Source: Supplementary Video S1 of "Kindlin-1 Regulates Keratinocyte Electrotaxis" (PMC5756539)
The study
The authors apply direct-current electric fields (EF) to cultured human keratinocytes, film them, and test what the focal adhesion protein kindlin-1 does in the response. Kindler syndrome (KS) is a blistering skin disease caused by mutations in FERMT1, the gene for kindlin-1.

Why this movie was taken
It is part of the first comparison of immortalised normal human keratinocytes (NHK) with immortalised keratinocytes from a KS patient (FERMT1 c.676insC/c.676insC). Six transmitted-light panels: NHK left, KS right; rows from top: no EF, 100 mV/mm, 200 mV/mm. In the EF panels, - marks the cathode (left) and + the anode (right). Coloured dots mark individual tracked cells and the lines their paths; colours only tell cells apart. The meaning of the red arrow in the NHK 200 mV/mm panel is not stated for this movie; it may mark the field direction. Each panel has its own clock, from 0 min; the clocks legible at the end read 75 to 120 min, so panels differ in length. No scale bar is visible.

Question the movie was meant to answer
How do NHK and KS cells move without a field and at two field strengths, and do the two cell types differ?

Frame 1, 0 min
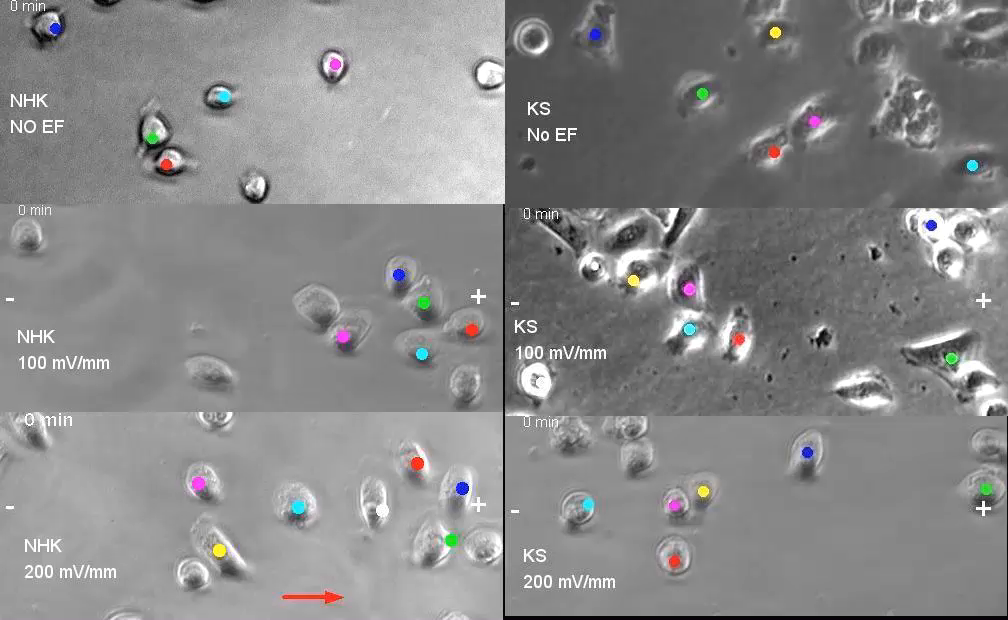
Keratinocytes crawl by pushing out an actin-rich lamellipodium and gripping the substrate through integrins, mainly β1 integrins on matrix. Kindlin-1 binds the β-integrin tail and, together with talin, switches the receptor to its high-affinity state and links it to the cytoskeleton. Wounded epidermis loses its transepithelial potential locally, creating a field of roughly 100-200 mV/mm with the cathode at the wound, and in other studies normal keratinocytes steer toward that cathode. The experiment asks whether KS cells, which carry a FERMT1 mutation expected to disrupt kindlin-1, can still move and still read this cue; the panels without a field separate basic motility from steering.

At time zero no cell has a path yet, so neither speed nor direction can be judged. Most cells sit singly or in small groups, free to migrate individually. Both genotypes include oval and elongated cells, and some KS cells at 100 mV/mm are stretched into angular shapes, so the mutation does not abolish attachment; kindlin-2 may partly compensate. A few bright, round cells are probably poorly spread or dividing. The cells show no shared orientation toward the cathode. Because starting shape and crowding differ between panels, the later paths will be better evidence than shape.

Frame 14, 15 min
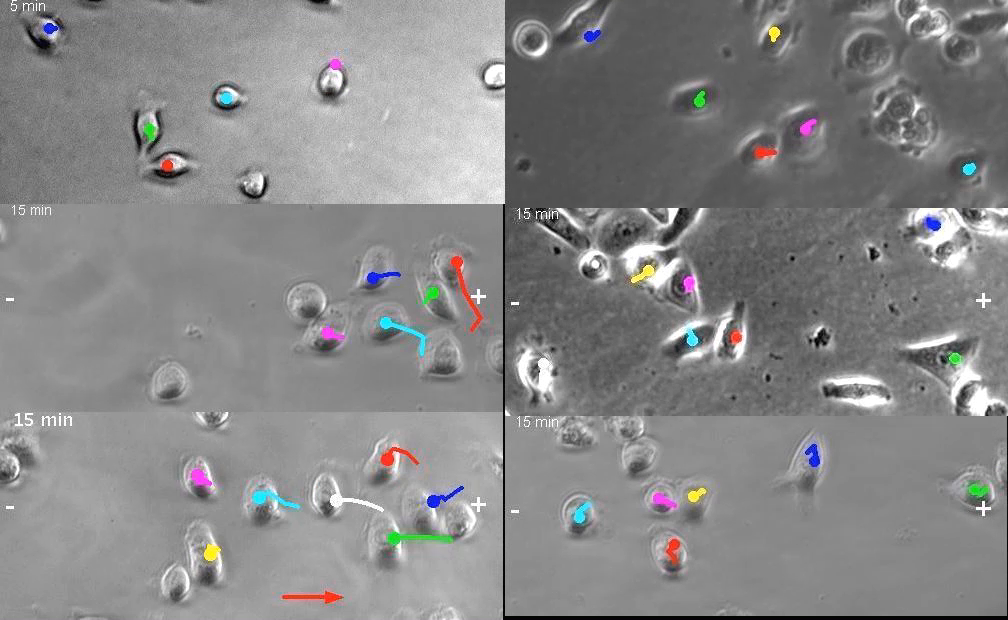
The normal keratinocytes are already polarising toward the cathode, most clearly at 200 mV/mm. There, five of seven tracked cells have moved mainly cathodally, two by more than their own width, and some had begun to shift that way by 5 min. That is probably too fast to need new gene expression; more likely the field biases receptors or channels at the membrane (EGFR and PI3K signalling are implicated in other work), so existing actin machinery protrudes on the cathodal side. At 100 mV/mm the response is looser: one cell first moves across the field, then turns to the cathode, while another stays slightly anodal.

The KS cells still move and reshape, but their paths in both fields are short and mixed, though a few at 200 mV/mm lean cathodally. Weaker integrin activation could limit traction, steering or both; these tracks cannot separate them. The normal no-field panel has reached only 5 min, so its short paths are not yet a fair baseline.

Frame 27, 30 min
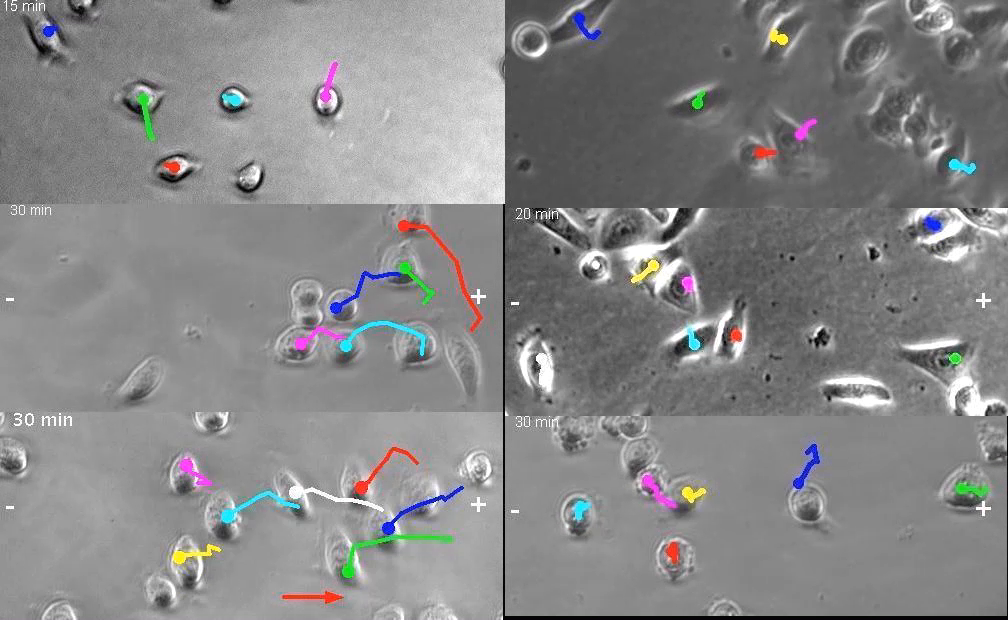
The field has now aligned the normal keratinocytes as a population: all five tracked cells at 100 mV/mm and all seven at 200 mV/mm have moved net toward the cathode. At 100 mV/mm, the cell that had lagged anodally reversed, and the one travelling across the field curved cathodally. These late turns suggest the field gradually biases an existing front-rear polarity. That bias is not absolute, since one cell at 200 mV/mm turned across the field by 30 min. A rounded cell at 100 mV/mm became two-lobed, probably in cytokinesis.

By 15 min without a field, two normal cells have moved in roughly opposite directions and the others little, so these cells can migrate undirected.

KS cells at 200 mV/mm make shorter moves; three lean cathodally, while one rounds up, withdraws its tail and moves mostly across the field. Weak steering therefore remains possible. KS cells at 100 mV/mm, whose clock reads only 20 min, mostly stay near their starts; the two that move most have covered well under two cell widths, one across the field and one obliquely toward the anode. Poor integrin-based traction could explain the short paths, but not their mixed directions by itself.

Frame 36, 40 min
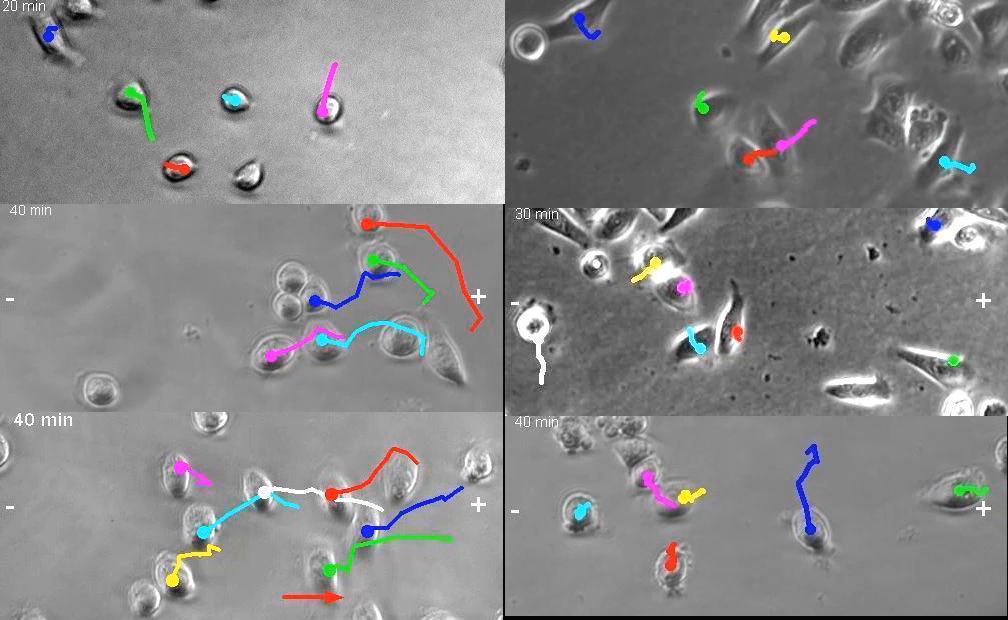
The normal keratinocytes hold their cathodal polarity and correct deviations: all five tracked cells at 100 mV/mm and all seven at 200 mV/mm step cathodally again, though one at 200 mV/mm barely moves and another travels mostly across the field. The 200 mV/mm cell that had turned across the field swings back, suggesting that the field keeps re-biasing protrusion. At 100 mV/mm, the two-lobed cell is now two adjoining round cells, supporting cytokinesis.

One KS cell at 200 mV/mm travels at least as far as its normal neighbours, but across the field and slightly anodally, while regaining an oval shape. At 100 mV/mm, a spindle-shaped KS cell rounds up as its centre shifts across the field, perhaps through tail release or mitotic entry. Poor traction therefore cannot be the whole explanation; a steering defect looks more likely, although most other KS cells barely move. Three KS cells without a field have also drifted the same way as the cathode side, so I would now give less weight to the slight cathodal lean at 200 mV/mm.

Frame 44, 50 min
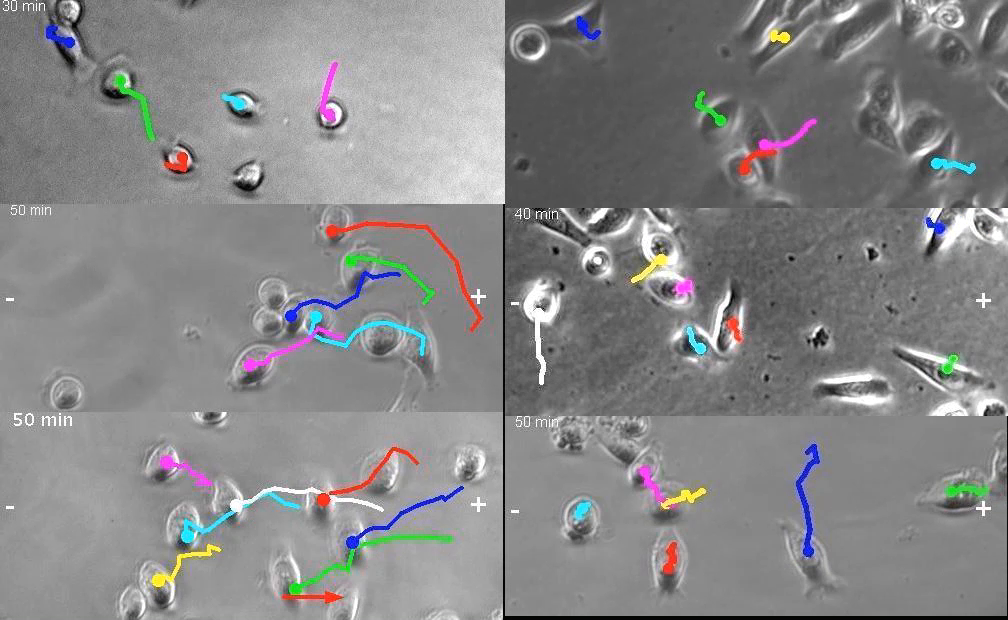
The normal keratinocytes keep their cathodal bias, even in rounded cells. All seven tracked cells at 200 mV/mm gain cathodal ground, though one nearly stalls. At 100 mV/mm four of five advance clearly, while the fifth steps cathodally, then turns across the field beside its neighbours, probably because contact briefly overrides steering. Both presumed daughters there also shift cathodally while still adjoining, as does an isolated round cell nearer the cathode; nearby debris stays fixed, so this is not stage drift. Without a field, at 30 min, normal cells make short, mixed moves and one reverses, which supports field steering.

The most motile KS cell at 200 mV/mm still crawls across the field, and now spreads a broad, forked front that way. It can therefore build a leading edge, but apparently does not place it by the field. Another lengthens across the field. One KS cell steps clearly cathodally, so weak sensing may remain. At 100 mV/mm most KS cells make small moves, but the cell that rounded up keeps travelling across the field by more than half its diameter, so here too motility persists without alignment to the field. Without a field, one KS cell now heads opposite to the others, so their earlier shared drift looks incidental.

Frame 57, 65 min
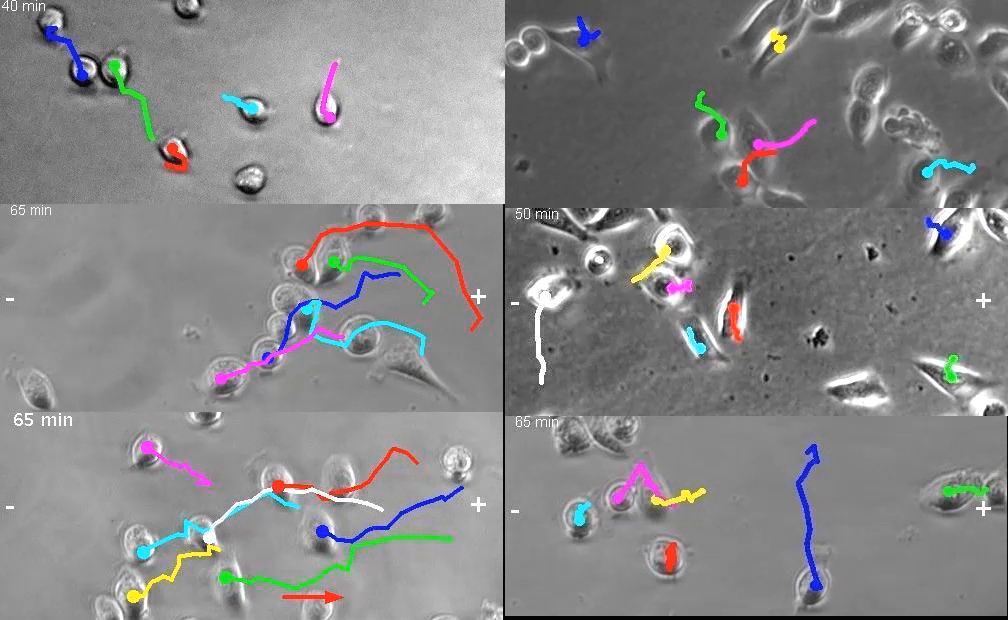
The field still holds normal keratinocytes on a cathodal course: all seven tracked cells at 200 mV/mm gain ground, including the one that nearly stalled. At 100 mV/mm four of five advance clearly, two of them with a large component across the field, while one barely moves in a crowd. The presumed daughters there have slipped slightly anodally, so contact with neighbours probably limits steering. Nearby, an untracked spread cell now trails a long tail toward the anode, a front-rear axis matching the field. Without a field, normal cells take mixed directions and one doubles back.

The most motile KS cell at 200 mV/mm lost its forked front and rounded, still moving across the field; its long path yields almost no net displacement along the field axis. Weakly stabilised adhesions might explain the collapse. Another KS cell rounds up, while one turns clearly cathodally, so residual sensing remains possible. KS cells at 100 mV/mm reshape and make short moves; the one that had been crossing the field turns slightly anodally, and a spindle cell shifts across it. Without a field, a round KS cell becomes two, suggesting division, and another turns lumpy, perhaps blebbing.

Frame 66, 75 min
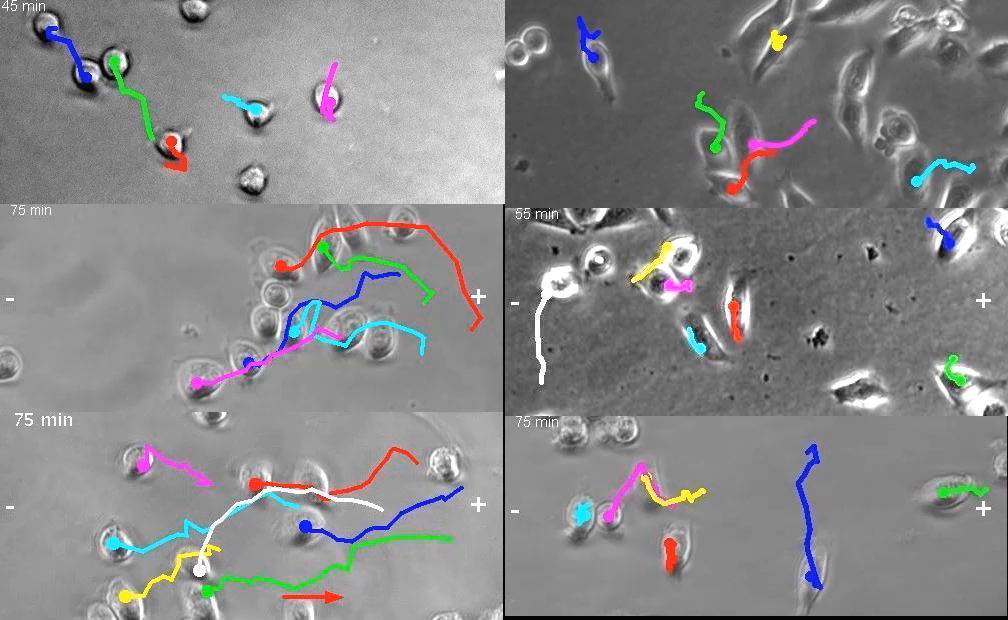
The normal keratinocytes now show the rear half of the migration cycle working with the field. At 100 mV/mm, the spread cell with the anodal tail retracts that tail and rounds as its body moves cathodally, so adhesions at its rear have released. All five tracked cells there gain cathodal ground, including the one stalled in the crowd, and the presumed daughters resume cathodal movement, so crowding only delays steering. At 200 mV/mm the bias persists, but two cells move mostly across the field. Without a field, one normal cell doubles back.

The most motile KS cell at 200 mV/mm stops and slightly reverses while lengthening across the field; a rounded KS cell also re-elongates, which argues against mitotic rounding. Both can remodel adhesions and shape, but do not orient cathodally. Two others step partly cathodally, so residual sensing remains possible. KS cells at 100 mV/mm hardly travel, although one rounds up. Without a field, the lumpy KS cell becomes more compact; its fate is unclear.

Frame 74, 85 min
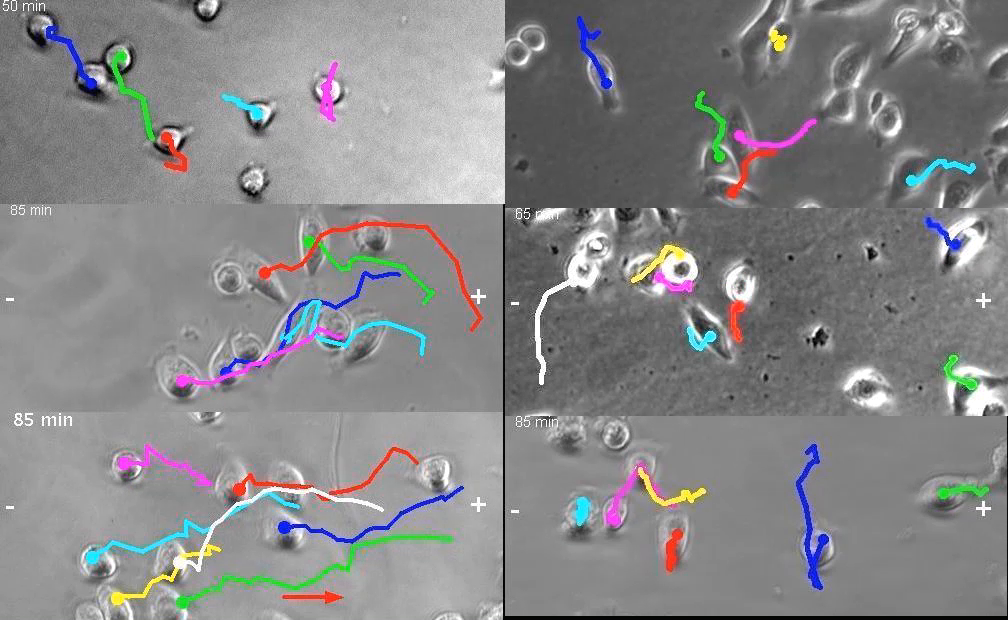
The normal keratinocytes keep renewing their cathodal polarity: all seven tracked cells at 200 mV/mm gain ground, including the two that had mostly been crossing the field. At 100 mV/mm, the four cells whose positions are clear also advance, and a round cell, apparently one of the presumed daughters, has separated toward the cathode. Without a field, normal cells take short, mixed steps and one retraces its path.

The most motile KS cell at 200 mV/mm turns back along its own path across the field and rounds up, while its neighbours barely move. Reversal with no cathodal correction suggests that its front and rear can swap without the field choosing between them. At 100 mV/mm, a KS spindle cell rounds up, and the KS cell with the longest path, which had been crossing the field, turns and moves most of a cell diameter toward the anode until it touches a round neighbour. Several other cells shift slightly anodally while debris stays fixed. Wandering and attraction to neighbours are likelier than anodal steering, but the longest-travelled cell plainly lacks a cathodal course.

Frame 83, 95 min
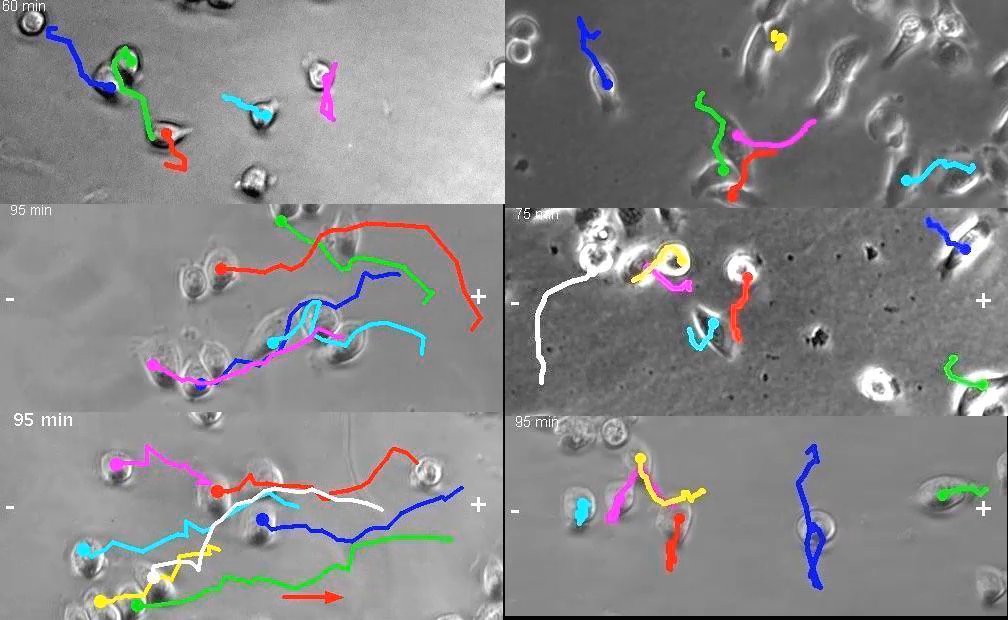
The normal keratinocytes show no sign of adapting to the field after more than 90 min: all seven tracked cells at 200 mV/mm, and all five at 100 mV/mm, again gain cathodal ground, though some only slightly. One at 200 mV/mm advances about a cell width. At 100 mV/mm, a spindle-shaped cell trailing an anodal tail draws it in and rounds up as its body travels cathodally, again showing that rear release follows the field axis. Without a field, one normal cell turns back and the others take short, mixed steps.

The most motile KS cell at 200 mV/mm continues back across the field with only a slight cathodal component, and has lost every protrusion: it is now a smooth, sharply outlined round body. It has probably released most of its adhesions, though mitotic entry or injury could look the same, and in this shape it has no visible front for the field to place. At 100 mV/mm, a tracked KS cell, already rounded, shifts across the field, and an untracked neighbour also rounds. Two others drift slightly anodally. Weak or unstable adhesion could explain the rounding, though mitotic entry remains possible.

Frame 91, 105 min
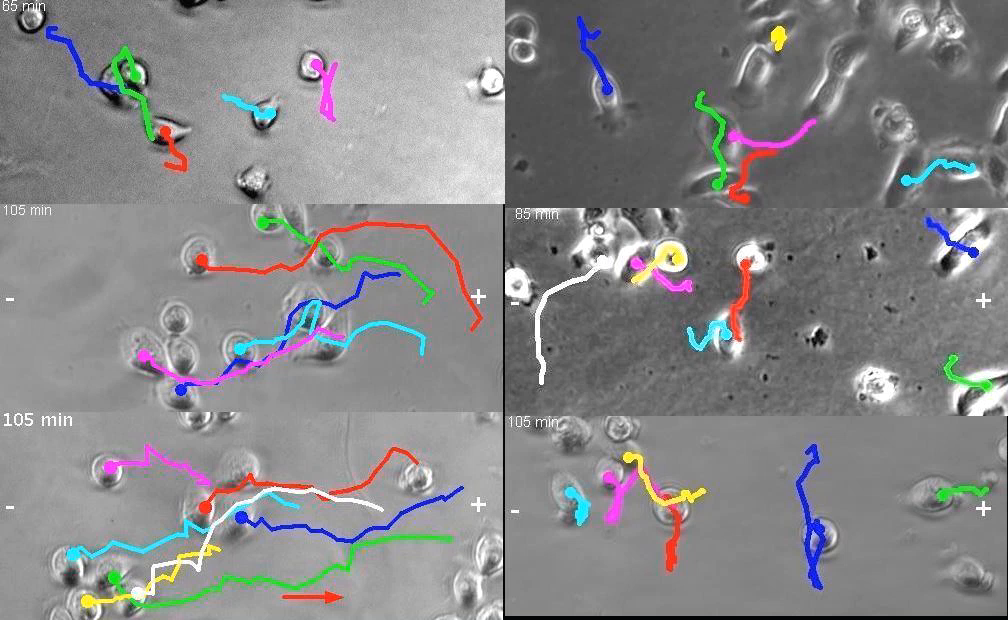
The normal keratinocytes keep turning field sensing into cathodal travel: all five tracked cells at 100 mV/mm and all seven at 200 mV/mm gain ground. One at 100 mV/mm breaks clear of a crowd, and one at 200 mV/mm combines a long cathodal step with a swing across the field. Such detours fit repeated biasing of protrusion rather than a fixed heading. Without a field, one normal cell again doubles back.

The KS cells at 200 mV/mm now give better evidence of residual sensing. Three of six tracked cells step cathodally, as does an untracked cell, while a fourth stays put, which argues against stage drift. Kindlin-2 or remaining talin-driven integrin activation might support this. The other two should not be counted as steering errors at this stage: the most motile cell remains smooth and round and has almost stopped, and a second cell shifts across the field and rounds up into the same shape. Loss of stable adhesion is a plausible cause, but division or injury cannot be excluded. At 100 mV/mm, a KS spindle cell withdraws its ends and compacts while shifting anodally, and a bright cell enters from the cathodal side, so no shared cathodal steering is evident there.

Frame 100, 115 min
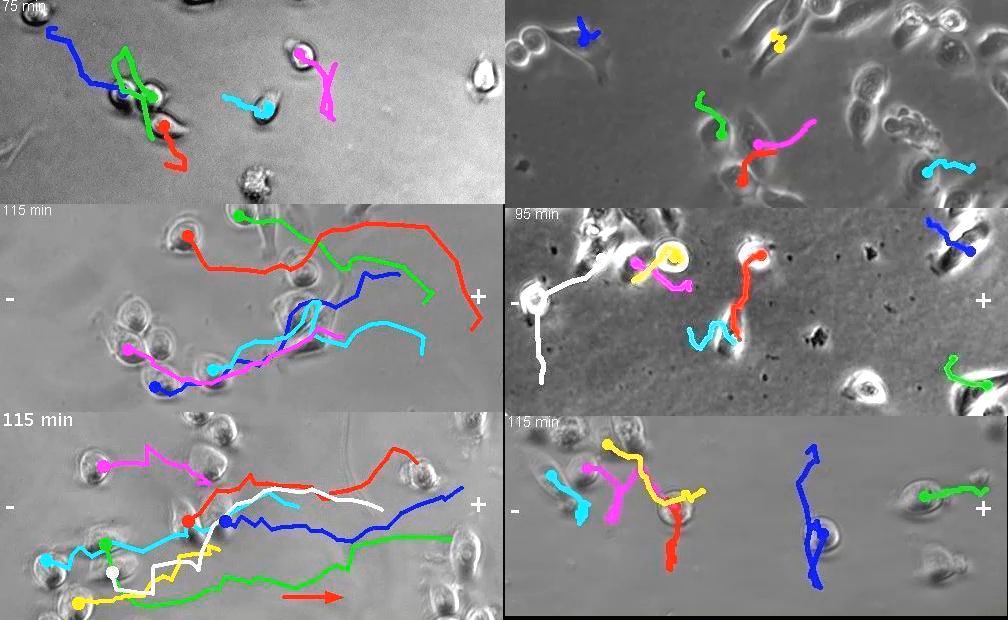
The KS cells at 200 mV/mm now show a repeated cathodal response, so their steering looks weakened and patchy rather than absent. Four of six tracked cells step toward the cathode, about as far as the average normal cell at this strength, and an untracked cell shifts the same way. The other two, including the formerly most motile cell, stay in place, so stage drift is unlikely; both are still smooth and round, so every tracked KS cell that has not rounded up is now moving cathodally. Residual integrin activation may let a stronger field bias protrusion, while adhesion limits which cells can act on it. At 100 mV/mm the bright KS cell that entered from the cathodal edge moves further anodally, as does one tracked cell, while an untracked rounded cell flattens, showing that it can rebuild adhesion. The longest path there now jumps to the bright newcomer while its own cell stays in the cluster, so its apparent cathodal step is a tracking swap.

All twelve tracked normal cells in the fields gain cathodal ground, though one at 200 mV/mm moves mainly across it; without a field, normal steps remain mixed.

The KS cells without a field appear to jump back and their paths shorten because that panel shows an earlier moment again, so this is not migration.

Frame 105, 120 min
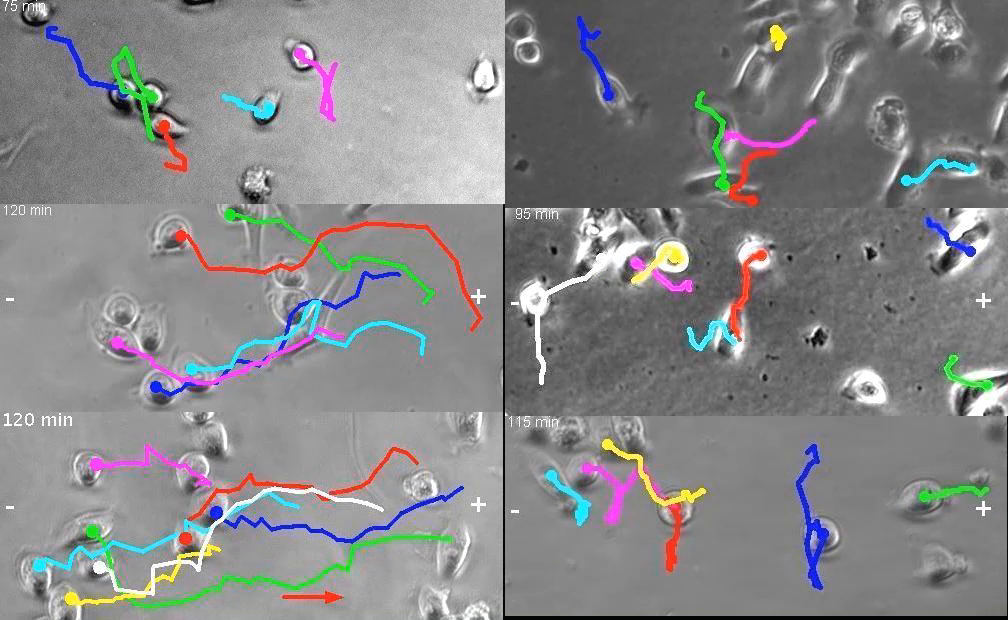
The normal keratinocytes stay coupled to the field for the full two hours. All seven tracked cells at 200 mV/mm step cathodally, although one moves almost entirely across the field. At 100 mV/mm four of five gain ground, while the fifth stays put. The untracked neighbours in its cluster still move cathodally, so that pause looks local rather than a loss of sensing. This persistence suggests continued re-biasing of protrusion and rear release.

The KS cells without a field return to their later positions after the out-of-order images, so this jump is not migration. Their paths are mixed and some are long, so KS cells can crawl without a cue.

Both KS field panels and the normal no-field panel have stopped. Overall, disrupted kindlin-1 appears to weaken steering more than basic motility: at 100 mV/mm the KS cells show no shared cathodal course, and at 200 mV/mm it is patchy and late, with two of six cells rounded up. Reduced integrin activation is a plausible cause, but these tracks cannot prove it.

